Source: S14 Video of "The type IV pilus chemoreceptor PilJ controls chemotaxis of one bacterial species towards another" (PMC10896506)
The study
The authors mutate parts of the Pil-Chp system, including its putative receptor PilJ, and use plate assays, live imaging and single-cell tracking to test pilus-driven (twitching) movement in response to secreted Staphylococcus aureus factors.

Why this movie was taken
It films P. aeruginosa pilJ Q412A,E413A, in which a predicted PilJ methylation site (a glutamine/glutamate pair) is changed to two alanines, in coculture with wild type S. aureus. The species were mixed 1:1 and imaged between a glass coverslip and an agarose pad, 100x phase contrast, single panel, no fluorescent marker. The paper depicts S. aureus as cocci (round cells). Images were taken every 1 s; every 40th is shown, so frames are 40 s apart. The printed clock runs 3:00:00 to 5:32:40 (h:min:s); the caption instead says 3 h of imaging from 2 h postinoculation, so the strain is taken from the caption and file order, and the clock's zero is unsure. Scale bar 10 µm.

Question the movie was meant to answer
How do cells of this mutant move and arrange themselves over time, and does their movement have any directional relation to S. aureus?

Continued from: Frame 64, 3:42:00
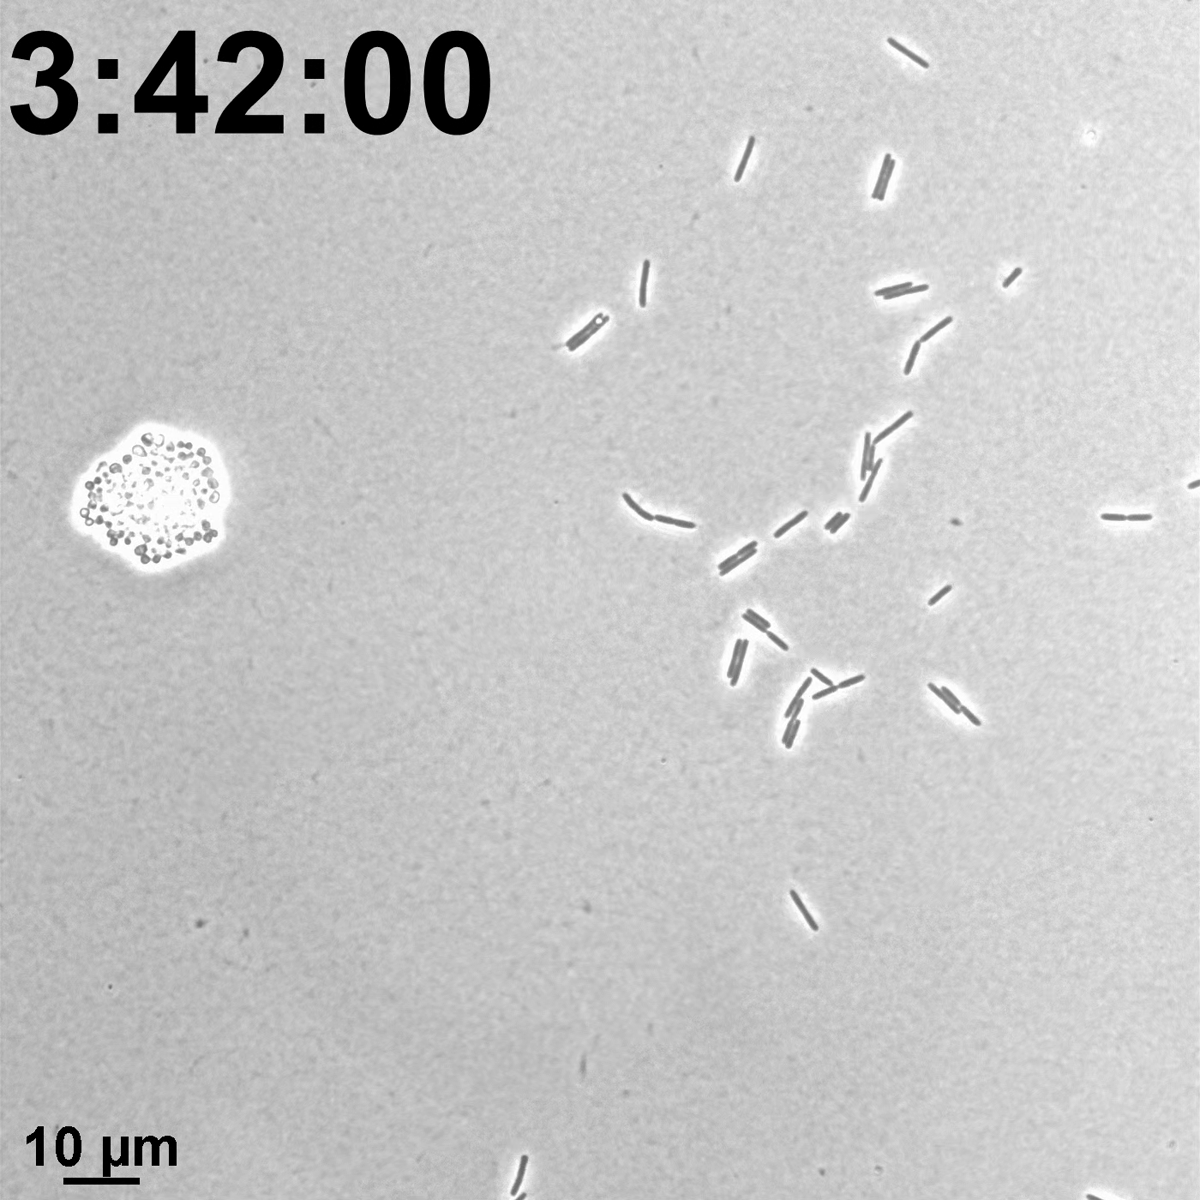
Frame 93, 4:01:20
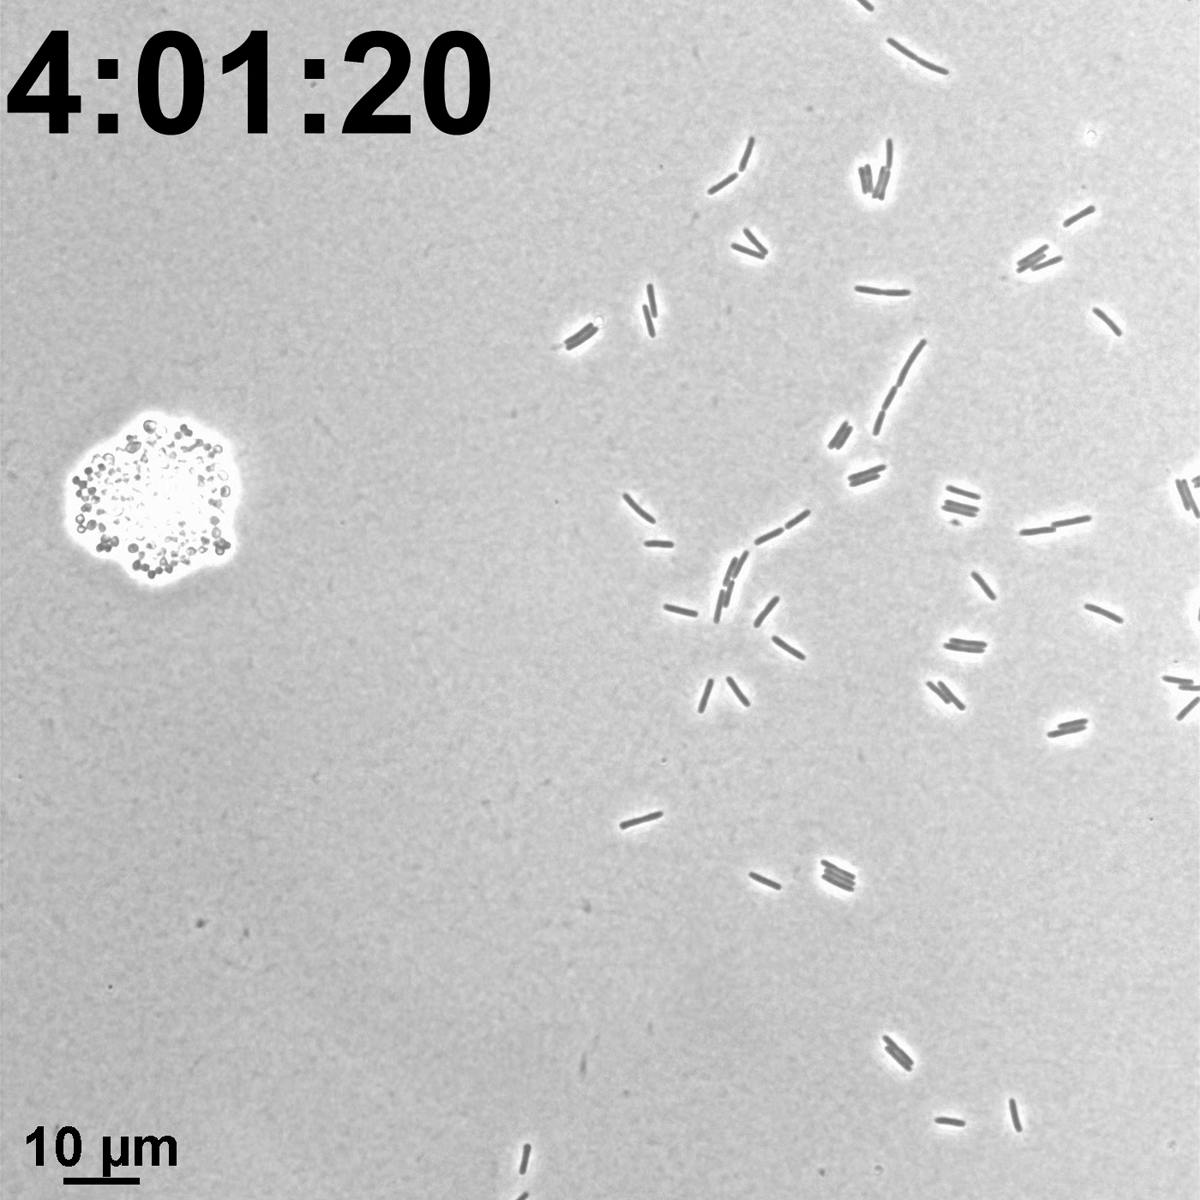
Growth, division and separation now spread the *P. aeruginosa* mutant population, but not toward *S. aureus*. Visible rods rise from roughly 45 to nearly 80, partly through entry from the far edge. Many are short daughters, and some still sit end to end in chains as they separate.

Twitching scatters these daughters in several directions. In the central cluster, single rods fan out around a remaining chain. At the bottom of the group, a pair sits almost still, then travels about 20 µm away from the colony in the last few minutes. Meanwhile, a lone rod creeps about 10 µm toward the colony's side while elongating. Such pauses and bursts probably reflect intermittent pilus activity within each cell.

The *S. aureus* colony gains roughly another 30% in area. Still, the pair nearest it hardly moves, and the closest edge of the population stays about 45 µm away. This weakens the case for strong attraction, although a weak bias or a signal too low at this distance remains possible.

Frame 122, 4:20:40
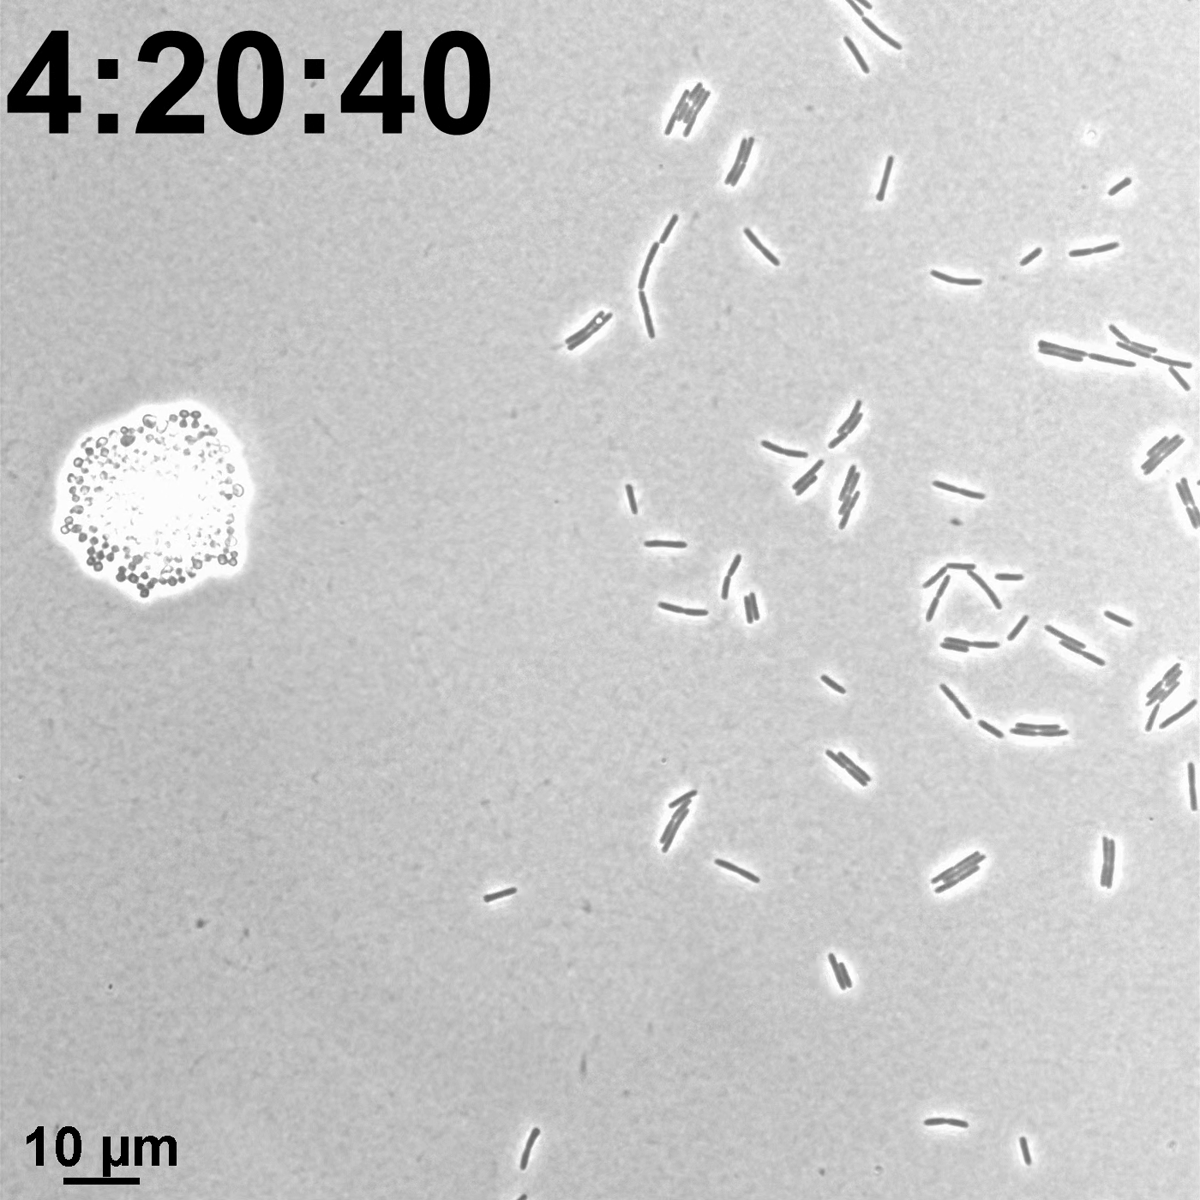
Twitching in this *P. aeruginosa* mutant can persist over many cell lengths, but its heading changes with no consistent relation to *S. aureus*. An upper raft comes about 19 µm closer within 7 min, meets two resting rods, then turns and ends about 20 µm away, almost broadside to the colony, leaving a rod behind. A bottom pair travels some 37 µm and ends farther off. Such turns probably reflect a change in which poles or pili pull.

The lone rod that crept earlier stalls, elongates and apparently divides. One daughter then runs about 15 µm in 3 min, mostly sideways, gaining only about 5 µm on the colony, while the other seems to join an arriving pair.

Two solitary rods facing the colony grow from about 4 to 6 µm in place, so being nearer does not prompt approach. The colony gains roughly 30% in area, yet no rod comes within about 45 µm, further weakening the case for strong attraction at this distance.

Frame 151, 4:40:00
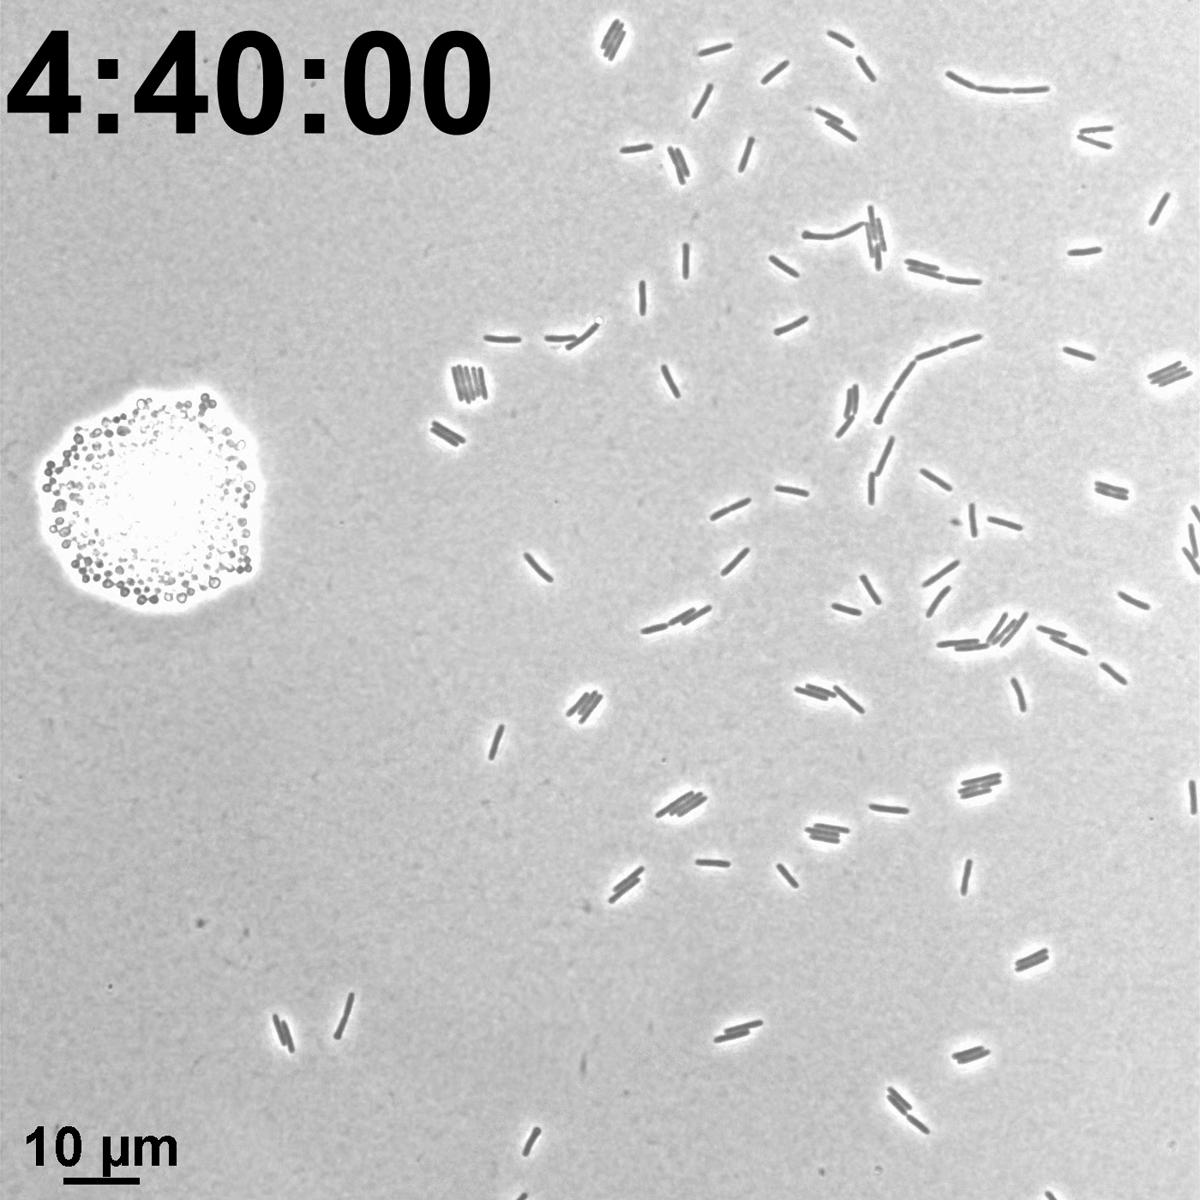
The *P. aeruginosa* mutant now crosses the 45 µm gap it had held from *S. aureus*, but mainly as a raft. Rods that had been resting or arriving in front of the colony gather by 4:33, and about seven then move together, probably splitting into a raft of five and a pair. They end about 25–30 µm from the colony's edge, having started near 55 µm. The last leg covers roughly 20 µm in 200 s but runs obliquely, so only about half of it is approach. Pili from several cells probably pull together here.

Others nearby do not follow suit. One rod advances to about 40 µm, turns aside and stalls, while the lower lone rod creeps some 26 µm around the colony without getting nearer. A pair entering from below gains about 18 µm.

My earlier case against attraction therefore weakens: sensing may work only at closer range. However, crowding and random spread into open ground could also bring cells here, while the colony gains roughly a third in area.

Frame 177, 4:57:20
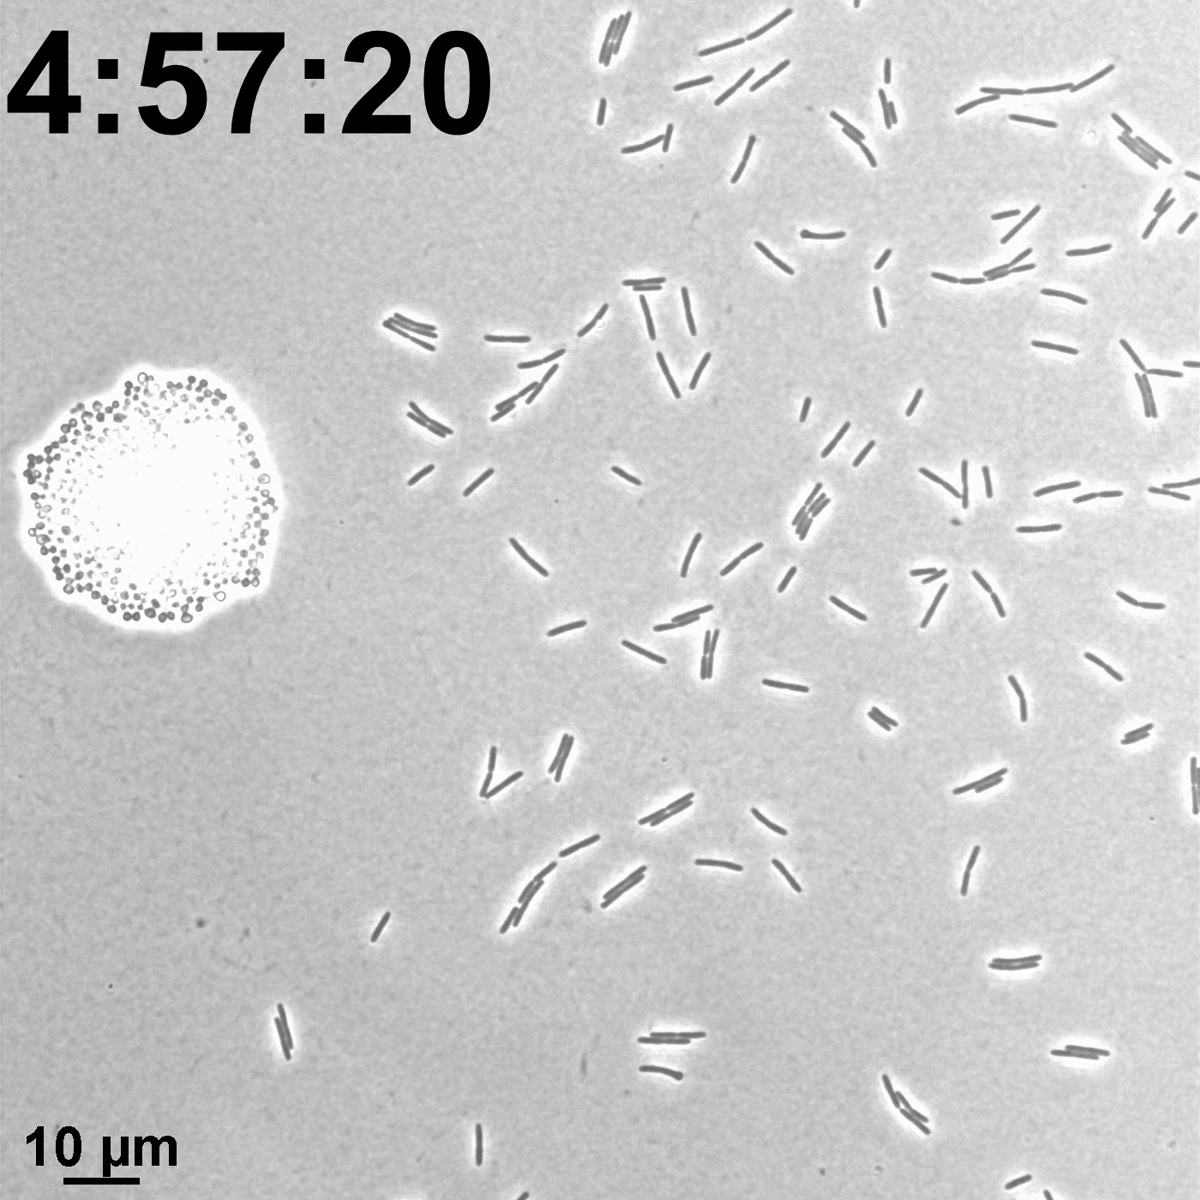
The raft that led the approach reverses, so entering this zone does not lock the *P. aeruginosa* mutant onto *S. aureus*. By 4:51 its five or so rods have backed about 20 µm away, to nearly 50 µm from the colony edge. The raft then breaks up within about 3 min. Some rods scatter nearby, while three or four line up closer in by 4:57, about 25 µm from the edge. They are probably former members, but mixing prevents certain tracking.

The pair beside it mostly elongates in place. Two short rods, probably from a small group, cover some 20 µm in the last 6 min, and one stops about 17 µm from the edge, the nearest yet. Farther below, a rod apparently divides and one daughter moves about 9 µm closer.

More cells thus get near, singly and in groups, but advance, pause and retreat coexist. Weak or poorly sustained bias fits, as does random spread of a growing population. The colony, about 40% larger in area, also narrows the gap by itself.

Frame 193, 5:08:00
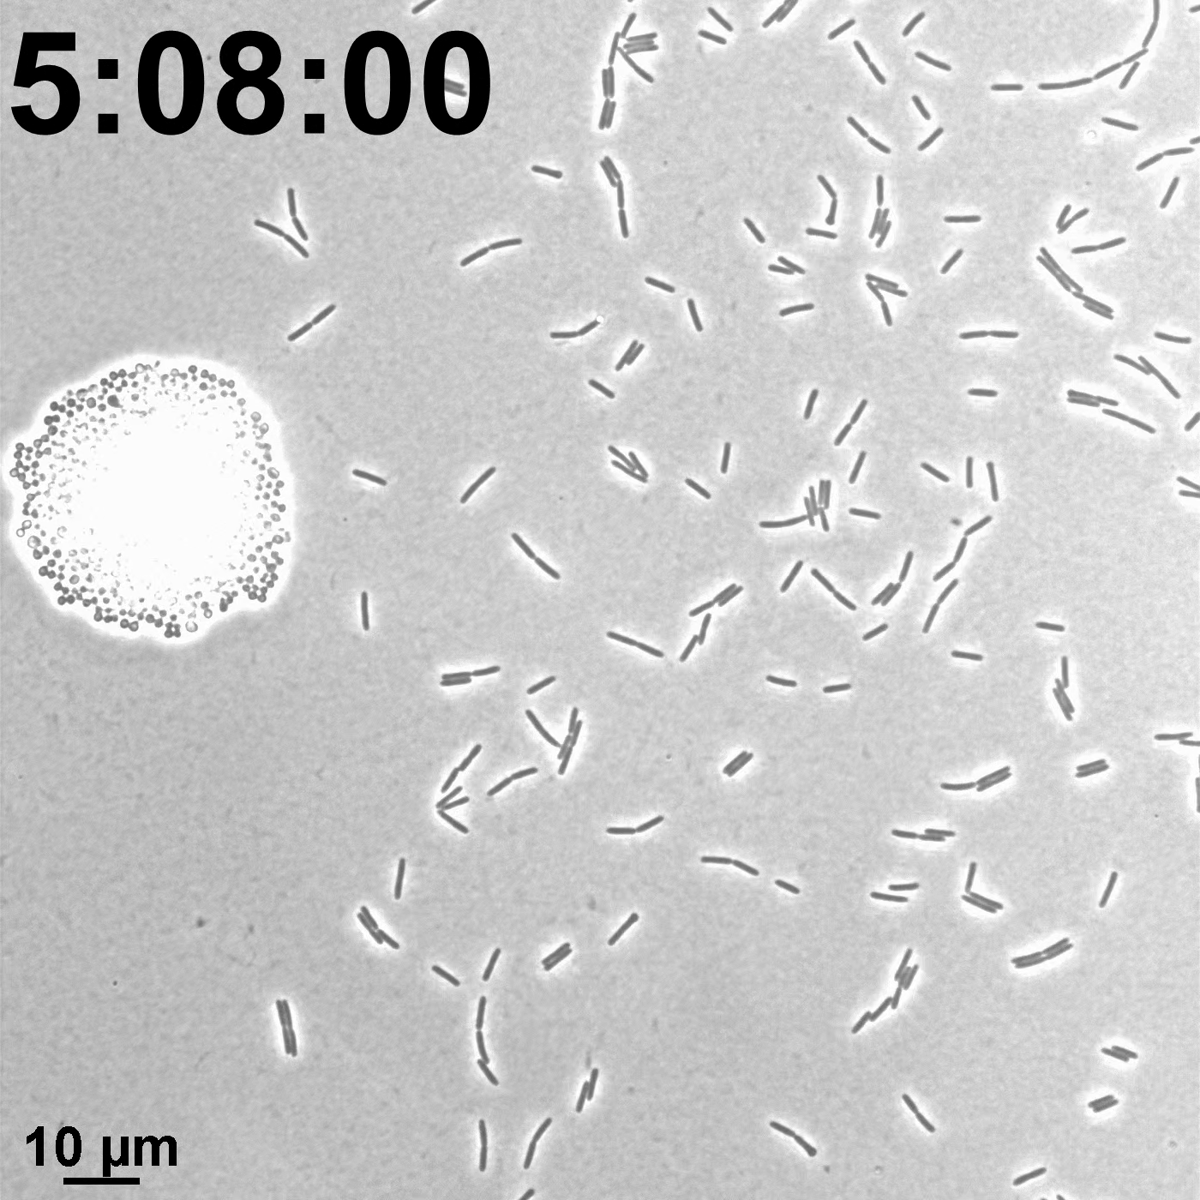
The *P. aeruginosa* mutant now reaches *S. aureus*, but its first contacts are fleeting. A short rod closes to about 5 µm at 5:01:20, and 40 s later a rod, probably the same one, lies wedged between the outermost cocci. It is gone by 5:04:00. Another reaches about 5 µm by 5:06:00, lies along the rim at 5:06:40 and is probably the rod back near 10 µm at 5:07:20. By then yet another points one pole into the upper edge. A rod about 10 µm out waits there throughout. An end-to-end pair approaches more directly, closing about 20 µm in 5 min, most of it in one burst.

The raft closest on the upper flank instead slides around the colony and breaks up. Some members stay 20–25 µm out, and others apparently continue past. Farther back, two solitary rods simply elongate, one now constricting.

Approach no longer requires a raft, so the mutant may keep some sensing at short range. However, tangential passes and retreats suggest that any bias is poorly sustained, and random spread still fits. The colony gains only about 20% in area, too little to explain the pair's approach.

